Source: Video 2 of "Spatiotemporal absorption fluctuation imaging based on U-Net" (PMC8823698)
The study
The authors film blood flow in live 2.5-day-old chicken embryos with a full-field camera and train a neural network (U-Net) on slices combining space and time, to make maps of blood vessels from short runs of raw images.

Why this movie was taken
It is the raw recording behind one of the two example fields used to test the method, shown before any network processing. The embryo is lit with low-coherence light centred at 540 nm (bandwidth 10 nm); no dye is mentioned. Contrast comes from absorption: red blood cells absorb more than the surrounding tissue fluid and look darker. Single grey-scale panel with black side bars. The camera ran at 500 frames per second with 100 µs exposure; playback speed is not stated and no clock is printed. The imaged square is about 0.83 mm × 0.83 mm (256 × 256 camera pixels). No scale bar.

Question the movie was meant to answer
Where in the field is red blood cell motion visible, and how does it compare between the different dark, absorbing areas?

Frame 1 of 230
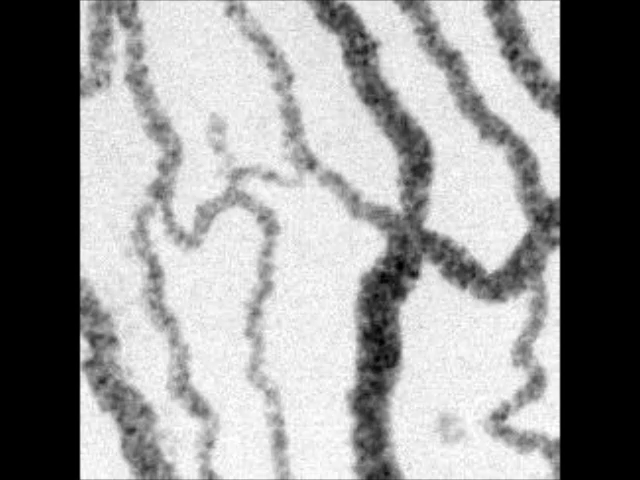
The embryo's young blood vessels form a branching, interconnected network, probably the yolk-sac plexus, where wider channels are being remodelled from a capillary mesh at this age. The heart already beats at 2.5 days and drives primitive red cells, which in chick are nucleated, through these channels. Their haemoglobin absorbs strongly near 540 nm, so the blood supplies the contrast, while plasma, vessel walls and tissue between vessels stay almost transparent.

Red cells now fill most of the network. The trunk through the centre, roughly 65–70 µm wide below the junction and 55 µm above it, absorbs most, as expected from a deeper, more cell-rich column. The cross-branch, about 55 µm, comes next; most other branches, about 25–40 µm, are paler, with fewer cells in the light path. Their mottled texture comes from uneven packing of cells, and its displacement between frames should reveal flow. The trunk meets the cross-branch at a junction, though in projection one vessel could also pass over another.

Two faint patches lie apart from the main channels, one beside a thin arching vessel and one in the tissue gap to the right of the lower trunk. They could be stalled cells, poorly perfused sprouts or blood out of focus. One frame cannot show direction, speed or whether any segment is perfused; the recording tests which absorbing areas carry moving cells.

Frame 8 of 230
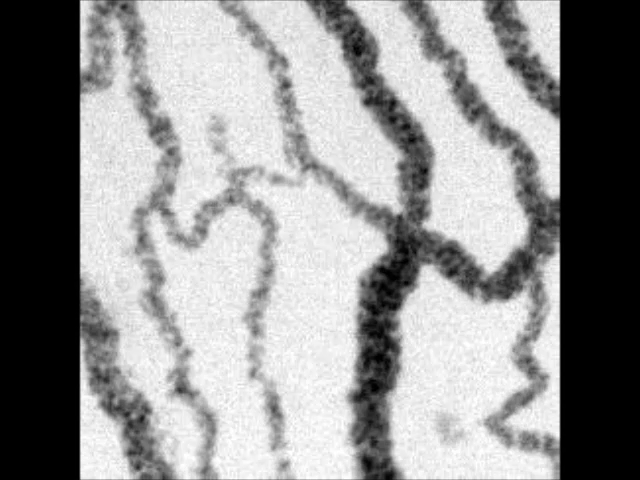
Red cells stream one way through the connected network. The grain of the lower trunk travels to the junction and continues into the upper trunk, the cross-branch and the narrower vessel that leaves on the other side, so the lower trunk feeds all three. Cells there advance 10 µm or more per frame, about a cell diameter, which makes them hard to follow by eye, yet the drifting grain still gives direction. Vessel courses and calibres hold, so the changing grain reports flow, not tissue movement or wall contraction.

The thin vessel alongside the lower trunk carries cells toward the arching vessel and is therefore its feeder: a dense cell group moves about 50 µm that way, with pale gaps around it. Probably few cells enter it at a time, so plasma separates them; in the crowded trunk, overlapping cells hide such gaps.

Both faint patches keep their form and position, varying hardly more than the cell-free tissue. This fits stationary absorbing cells rather than through-flow.

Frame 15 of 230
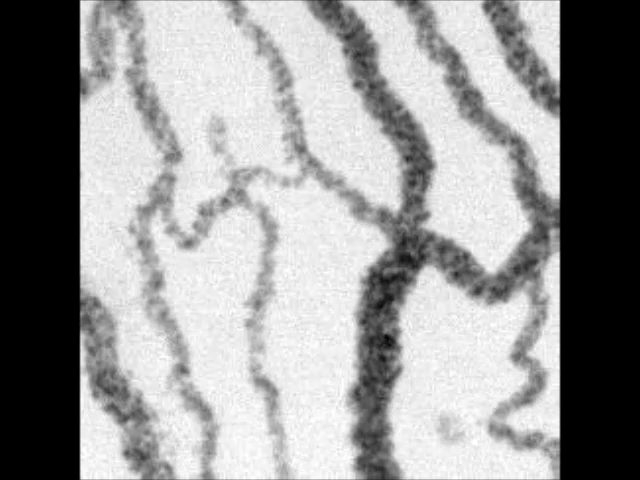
Red cells slow together in all the connected vessels, by about a fifth, while keeping their directions. A slowdown shared by wide and narrow vessels points to falling driving pressure, probably the trough between heartbeats, rather than to a local obstruction, but one slowing cannot establish a rhythm.

In the thin feeder of the arching vessel, the dense cell group below the gaps advances about 45 µm and closes them as it rounds the lower bend. Those gaps were therefore passing plasma spaces, which supports the earlier reading of sparse cell entry.

The trunk and cross-branch look paler and smoother only in the last frame, without narrowing; so many cells could hardly leave at once, so this is a contrast or compression shift rather than dilution. The lower trunk, which supplies the vessels leaving the junction, stays darker than the upper trunk, as expected from its greater width and probably greater depth.

Both isolated patches stay unchanged, so they still show no through-flow.

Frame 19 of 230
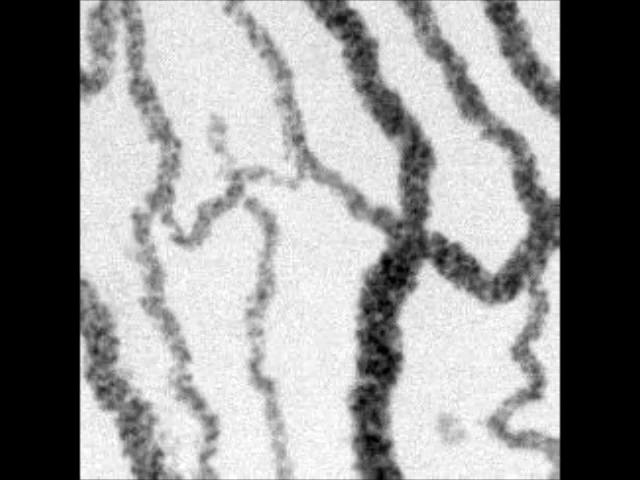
Red cells throughout the network reach their slowest speed so far, about a fifth below average, without stopping or reversing. Narrow vessels still carry cells about 4–5 µm per frame.

A plasma space arrives at the top of the thin feeder, just where it divides into the arching vessel and the small link. A pale gap opens there: the cells ahead have moved on into the daughters, and the tip of the following column advances about 15 µm into it. The lumen therefore looks open, and transient wall closure is less likely. Because flow comes up the feeder, this is an uneven supply to the branch point, not a choice made by cells leaving the arch. The small link also carries a thinner, broken column on its way to the vessel nearer the trunk.

In the trunk and cross-branch, absorption has recovered with no change in calibre, as expected if the preceding paling was optical. Both isolated patches persist in place, without through-flow.

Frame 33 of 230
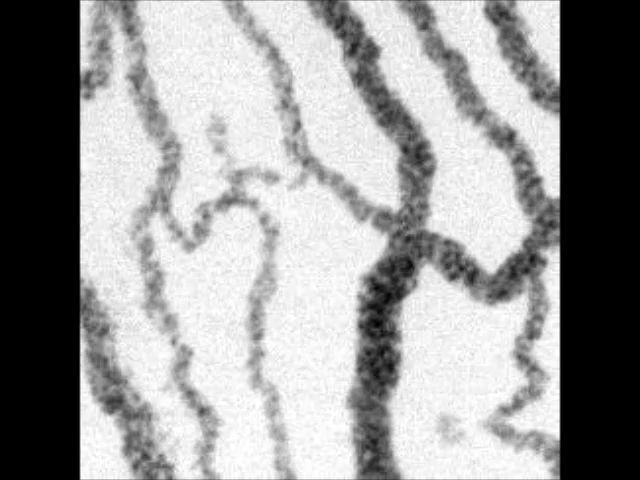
Red cells speed up again in all the connected vessels, from their slowest to well above average, so the slowdown was one phase of a shared pulse. Vessel calibres stay steady while this happens.

Cells coming up the thin feeder close the gap at its mouth almost at once, so its column again runs unbroken into the arch. That confirms a passing plasma space. Meanwhile the small link from the arch toward the vessel nearer the trunk thins and then breaks, with cells on both sides of the break. The cells ahead are being carried on while few follow, so the link probably contains plasma there rather than having lost its lumen.

In the lower trunk, dense stretches of cells sweep up to the junction with paler ones behind them. The lowest visible stretch looks paler than the segment above in part because it usually is, and in part because less overlapping cells are entering it.

The winding side vessel carries a thin, patchy column toward the right end of the cross-branch. Both isolated patches still show no through-flow.

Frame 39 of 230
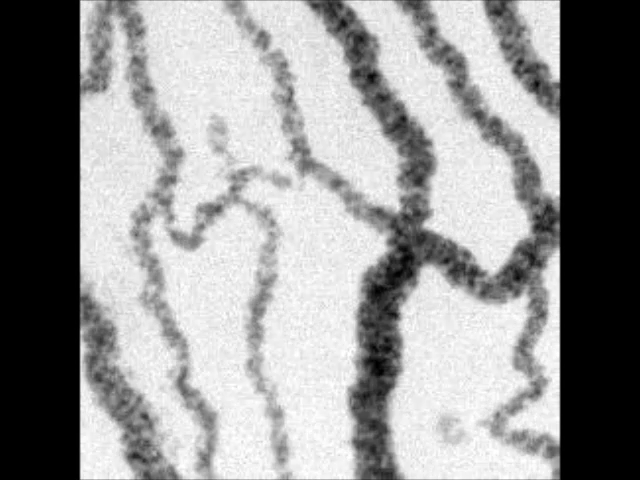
Red cells pass the crest of their shared surge. In the small link from the arching vessel, the leading end of the column moves about 15 µm into the gap toward the vessel nearer the trunk, 2–3 µm per frame, while the short stub of cells on the far side fades as it is carried into that larger vessel. Advance on one side and clearance on the other show a plasma space moving through an open link. The link is the slowest vessel in the field; cells in its feeder cover about 7 µm per frame and those in the trunk more than 10 µm.

In the trunk, cells keep moving up to the junction and divide among the upper trunk, the cross-branch and the vessel that runs from the junction to the link's far end. Darkness there changes from frame to frame, partly through contrast shifts, so it does not report cell supply reliably.

Both isolated patches remain. The faint thread between the upper one and the arch branch point, already there at the start, could be a poorly perfused or blind side branch; no cells pass along it.

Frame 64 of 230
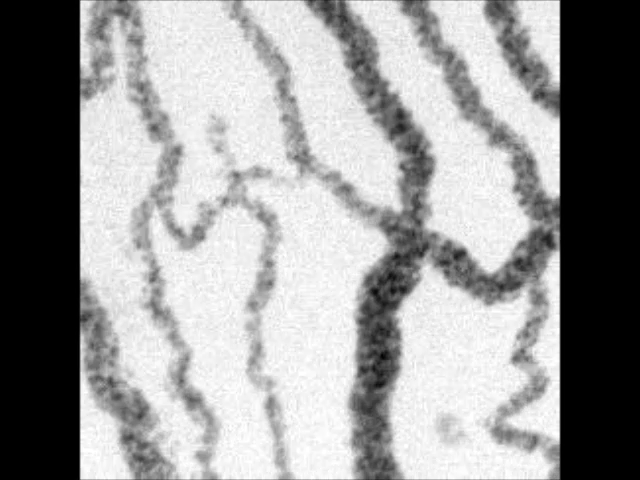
Red cells slow and surge once more across the whole connected network, with the trough about 28 frames after the previous one. A rhythm shared by every vessel is best explained by the heartbeat. Chick hearts near this age beat about 1.7–2.5 times a second (PMC10586597, PMC3402486), so the frames are probably some 14–21 ms apart, not the 2 ms of consecutive camera frames. On that scale cells move very roughly 0.1–0.15 mm/s in the small link, 0.25–0.4 mm/s in its feeder and 0.6–0.9 mm/s in the trunk.

In the small link, the leading cells complete their crossing and reach the vessel nearer the trunk within the first several frames. Only scattered cells follow, and the far half becomes a pale thread. Delivery and then dilution confirm that the lumen is open and irregularly supplied by the feeder.

The trunk and cross-branch pale at the very end without narrowing, mostly a contrast shift. Both isolated patches keep their form; the upper one only looks thinner in that same paler frame.

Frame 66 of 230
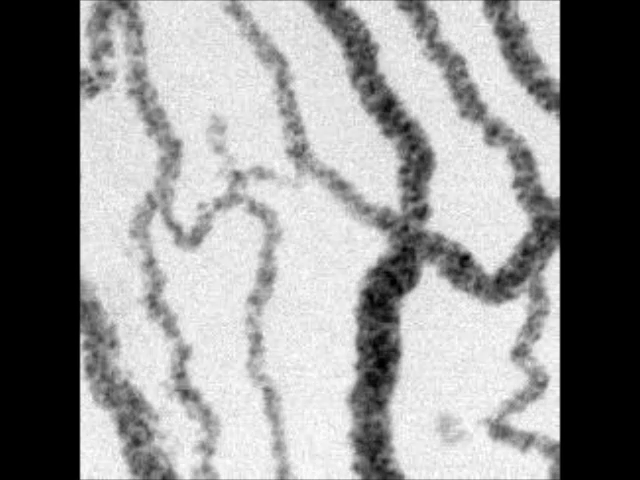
Red cells keep flowing through a network whose layout and calibres do not change over these two steps. They remain near the fast phase of the pulse: cells move about 12 µm in the feeder of the arching vessel and 25 µm or more in the trunk.

In the cross-branch, one dense cell group stays recognisable and moves some 15 µm away from the trunk. This agrees with the outward drift of the surrounding grain, so the trunk supplies the cross-branch.

The trunk below the junction absorbs more strongly, but the cell-free tissue also turns greyer, so a brightness shift accounts for at least part of this. The late paling just before was therefore largely optical.

The small link still carries few cells in its far half. The patch beside the arch looks as it did before that paling, so its cells had not shifted. The lower isolated patch also stays put, and neither shows through-flow.

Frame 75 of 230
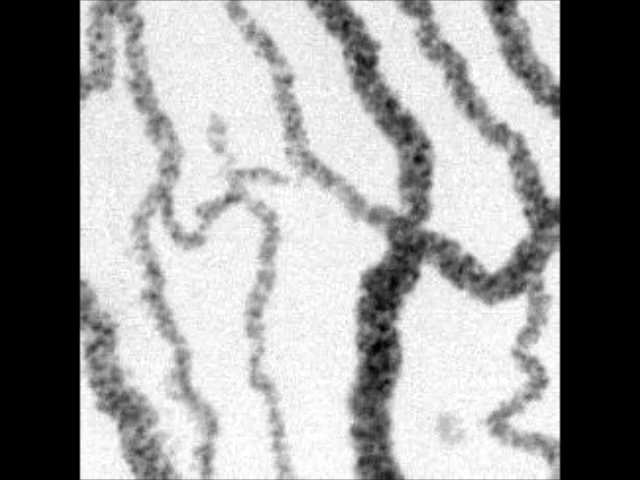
Red cells in the small link make a second advance toward the vessel nearer the trunk while the network as a whole slows toward the trough of its pulse. The end of their column moves about 20–25 µm along what was a pale thread, with a short, cell-poor stretch still ahead. This repeats the earlier direction of travel and strengthens the case for an open lumen that receives cells in groups separated by plasma. At 2–3 µm per frame the front is about as fast as the first, and much slower than cells in the feeder, which cover about 5 µm per frame here.

In the cross-branch, the dense cell group moves on with the stream and loses its outline as its cells re-sort among others, with paler stretches behind. The grain as a whole still travels away from the trunk, some 65 µm over the interval, so breaking up of one group does not weaken that direction. Calibres do not change.

Both isolated patches remain in place; no cells pass down the thread of the one beside the arch.

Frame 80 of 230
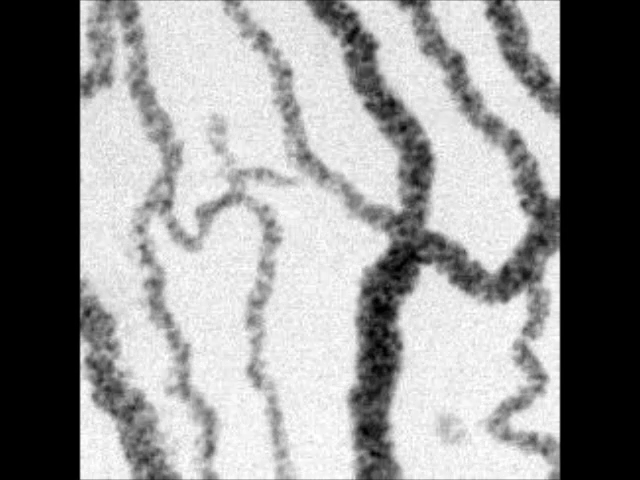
Red cells leave the slowest part of their pulse and begin to speed up. In the small link the second group keeps advancing, about 10–15 µm, and its tip now nearly reaches the vessel nearer the trunk. The tip tapers to a faint end while the bulk of the group lies well behind, so probably only a few cells lead. This supports the same open, intermittently supplied path.

The trunk just above the junction becomes more densely mottled over the last few frames. The tissue background hardly recovers its earlier brightness, so illumination or compression may contribute, but denser stretches arriving from the lower trunk would fit too, since cells move through the junction into this segment. In the cross-branch, dense and pale groups move on away from the trunk at constant calibre.

Both isolated patches stay put, with no sign of through-flow.

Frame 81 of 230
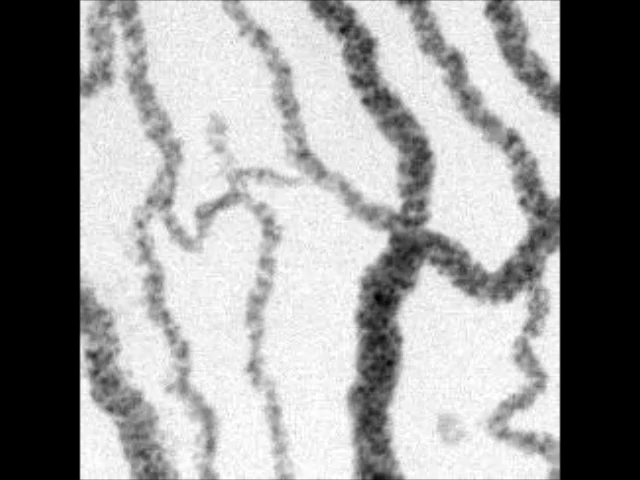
Red cells move only a few micrometres in the narrow vessels over this single step: about 2 µm in the small link and 5 µm in the feeder of the arching vessel and in the vessel leaving the right end of the cross-branch, less than a cell diameter. Consistent with this, the dense and pale cell groups in those vessels remain recognisable nearly in place. In the trunk, cells cover roughly 11–13 µm, about a cell diameter, which is why its grain looks reshuffled rather than shifted.

The trunk, its junction and the cross-branch look paler and smoother at unchanged calibre. So many cells could hardly leave all these segments at once, so a contrast or compression shift is more likely than dilution by plasma. It also weakens my earlier suggestion that a denser stretch of cells had arrived above the junction.

In the small link, the faint tip now almost touches the vessel nearer the trunk, consistent with the second advance. Both isolated patches stay put.

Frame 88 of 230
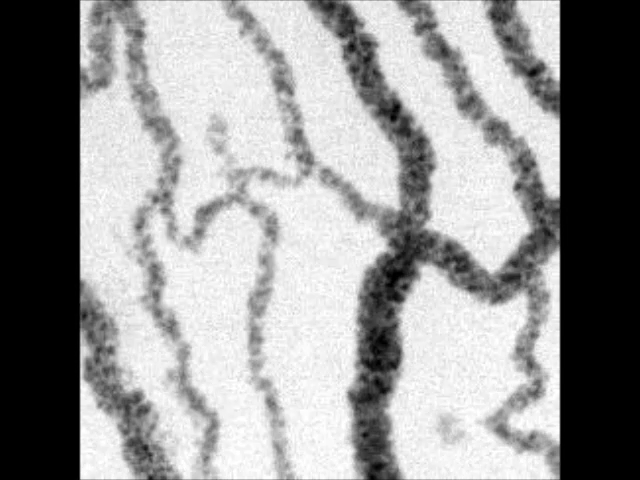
Red cells accelerate everywhere toward the crest of the next pulse. In the vessel that leaves the right end of the cross-branch, a dense cell group and the pale stretch ahead of it shift together about 40 µm away from the cross-branch. The cross-branch supplies it: its own grain runs from the trunk to that end, where the winding side vessel also delivers cells. Part of the stream probably leaves through the vessel at the edge of the field.

In the small link, the leading cells of the second group complete their crossing and join the vessel nearer the trunk. In the vessel between that entry and the trunk junction, a pale gap moves about 30 µm toward the entry. Cells there run from the junction to meet those from the link, so the two streams merge. The gap is therefore plasma between cell groups, and a change in calibre is not needed to explain it.

Both isolated patches stay put.

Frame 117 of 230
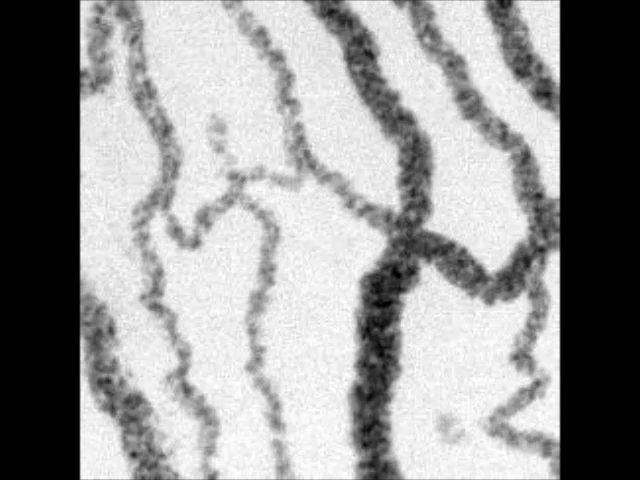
Red cells pass through one complete pulse: fast at the start, slowest near the middle and fast again at the end, about 28 frames apart, in every connected vessel. Calibres vary by no more than the measuring noise, so the heartbeat appears here as changing speed, not as visible wall pulsation. Flow never stops or reverses.

The pale gap between the small link's entry and the trunk junction is carried into the vessel nearer the trunk early on, and a second, longer pale stretch follows the same way. Passing plasma therefore explains the emptying and refilling. In the small link, cells remain sparse and uneven but keep drifting toward the same vessel.

A new gap appears late in the winding side vessel, at the bend between its two arms, with cells on both sides. Since this vessel carries cells toward the cross-branch, it is again probably plasma between groups.

The patch beside the arch and the lower patch keep their form and position through the whole pulse, so neither shows through-flow.

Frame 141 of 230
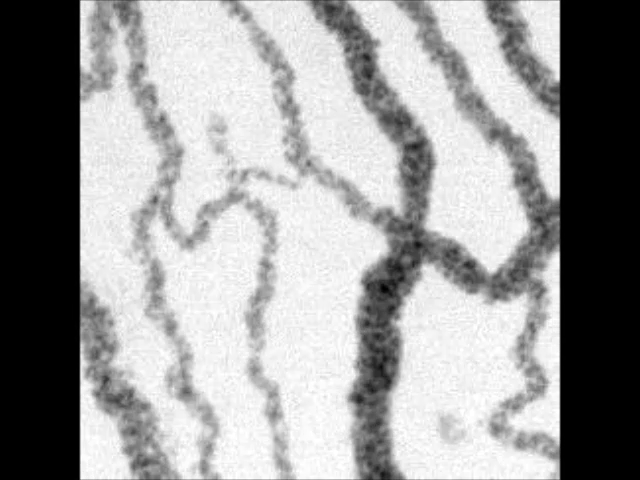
Red cells slow to another trough and recover. In the winding side vessel, the gap between the two arms is carried a short way toward the cross-branch and closes early, and the column runs unbroken through both arms by the end. A moving, quickly refilled gap makes passing plasma more likely than a narrowed lumen. The small link thins to a faint, beaded thread, probably because few cells enter it now; the beads still drift toward the vessel nearer the trunk.

In the vessel leaving the right end of the cross-branch, pale notches and dense groups move steadily outward, more than 100 µm over the interval, and in the trunk and cross-branch the grain keeps running from the lower trunk through the junction. The final paling of the dense vessels includes a contrast shift, since the tissue also brightens.

The beads in the patch beside the arch keep their positions and sharp outlines while cells in the nearby feeder travel about 150 µm. That favours stalled cells over flowing or out-of-focus blood. The lower patch also keeps a sharp, fixed texture.

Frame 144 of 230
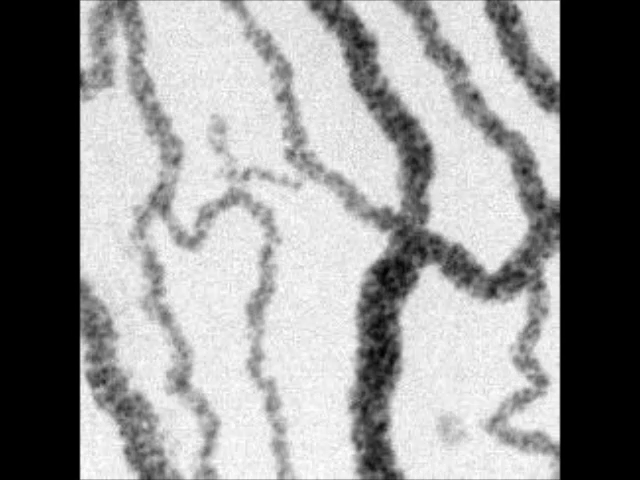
Red cells keep speeding up through open vessels of unchanged calibre. Over these three steps they travel about 15–20 µm in the narrow vessels and twice that in the trunk. In the vessel leaving the right end of the cross-branch, a dense cell group and the paler stretch behind it sit some 15 µm farther from the cross-branch by the end, in line with the outward flow seen before.

The trunk and cross-branch regain strong absorption while the tissue also turns greyer, so contrast accounts for at least part of it, as with the preceding paling. Their grain looks reshuffled by eye because cells move about a diameter or more per frame, but it still drifts from the lower trunk into the upper trunk and cross-branch.

The small link still carries only a beaded thread, with no dense new group near its far end. Both isolated patches stay in place, though so short an interval adds little.

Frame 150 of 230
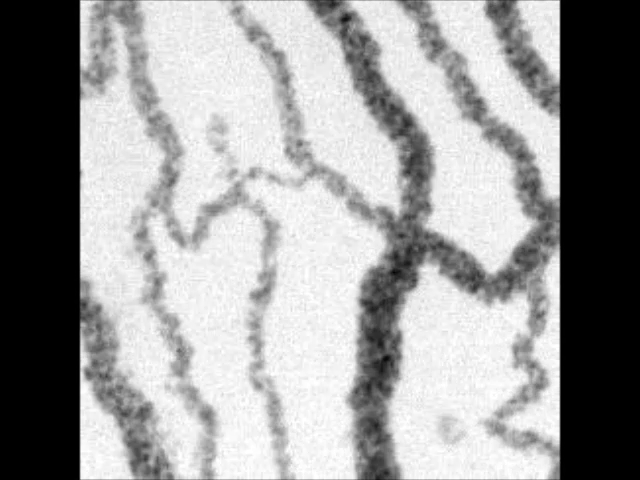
Red cells run at the crest of their pulse. In the small link, a small cell group in its first third moves about 10 µm on toward the vessel nearer the trunk, and the thread ahead of it, at first beaded and stopping just short of that vessel, reaches it by the end. Behind the group, near the branch point, the link looks pale for most of the interval. The mouth of the feeder thins at the same time, so probably few cells are arriving to share between the arch and the link; a preference for one daughter cannot be read from so few cells.

In the vessel leaving the right end of the cross-branch, a pale stretch near its bend moves about 35 µm farther out, as expected from its outward flow.

The trunk and cross-branch pale in the last step while the tissue brightens, so contrast contributes rather than cell loss alone. Both isolated patches stay in place, showing no through-flow.

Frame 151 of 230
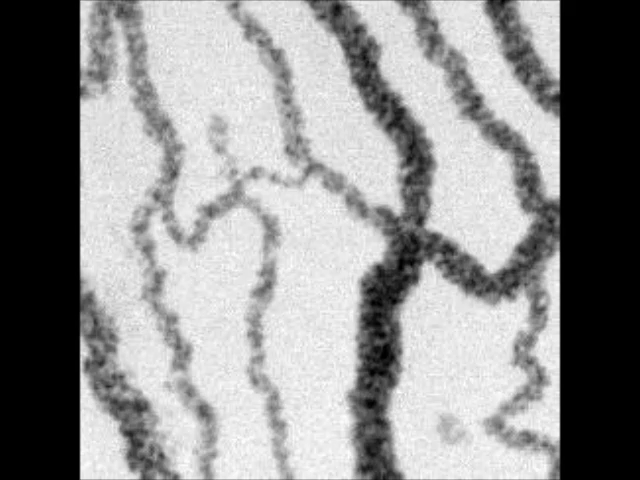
Red cells move about 2 µm in the small link, 6–7 µm in most narrow vessels and about 12 µm in the trunk over this single step, so it tells little new about flow. The trunk, its junction and the cross-branch absorb more strongly at unchanged calibre, and the cell-free tissue greys with them. So many cells could hardly enter all these segments in one step, so a contrast or compression shift is the likelier cause, and it makes the preceding paling look mostly optical too.

In the small link, the cells still reach the vessel nearer the trunk but look beaded again with the sharper grain. The continuity I described just before was therefore probably helped by smoothing, and the link still carries only sparse cells. In the vessel between the link and the trunk, cell groups also separate more clearly, probably with plasma between them.

Both isolated patches stay in place.

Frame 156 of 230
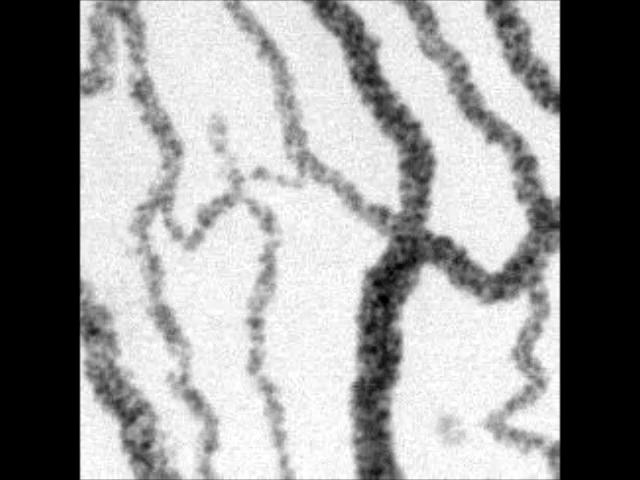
Red cells begin to slow from the crest of their pulse. In the winding side vessel, cells around pale, plasma-like pockets move together toward the cross-branch: a pocket near that end shifts about 25 µm in five steps, and the pocket behind it moves on and fades. The column left behind is thinner and smoother. Fewer cells lying side by side would explain this, though blurring could add to it. The moving pockets show that cells here are not stalled.

In the small link, a dense bead of cells moves about 10 µm toward the vessel nearer the trunk, and a pale, plasma-rich stretch opens behind it. In the thin feeder, a small pale break near its lower bend is probably plasma as well.

The upper part of the junction and the outer arm of the cross-branch pale while the trunk just below stays dense. Tissue brightening contributes, but passing stretches with fewer overlapping cells would fit the outward flow there. Neither isolated patch shows through-flow.

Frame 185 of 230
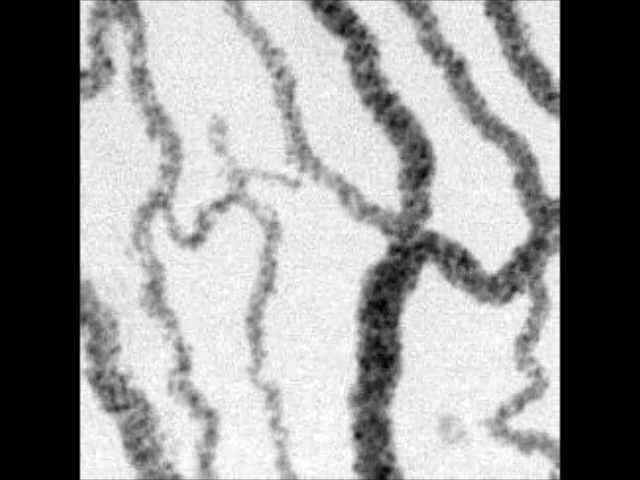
Red cells cross the small link in another clear group. A dense bead advances about 60 µm from its first half and approaches the vessel nearer the trunk by the end, with a long, cell-poor stretch behind it that leaves the link as a narrow thread. This is the same direction as before and again shows an open lumen that few cells enter.

The whole connected network meanwhile slows, surges and slows again through one pulse. In the vessel between the thin feeder and the broad channel, a dense group moves about 70 µm toward the far end of the arching vessel, and a second, lower group moves about 80 µm the same way, roughly 6 µm per frame. These cells do not supply the arch: cells in the arch arrive from the feeder, and both streams merge at that fork and leave together through the vessel beyond it, where cells move faster.

In the thin feeder, the break near the lower bend is carried on and closes, which favours passing plasma. The trunk stays densely packed, its cells moving up to the junction. Both isolated patches hold position while neighbouring cells travel more than 100 µm.

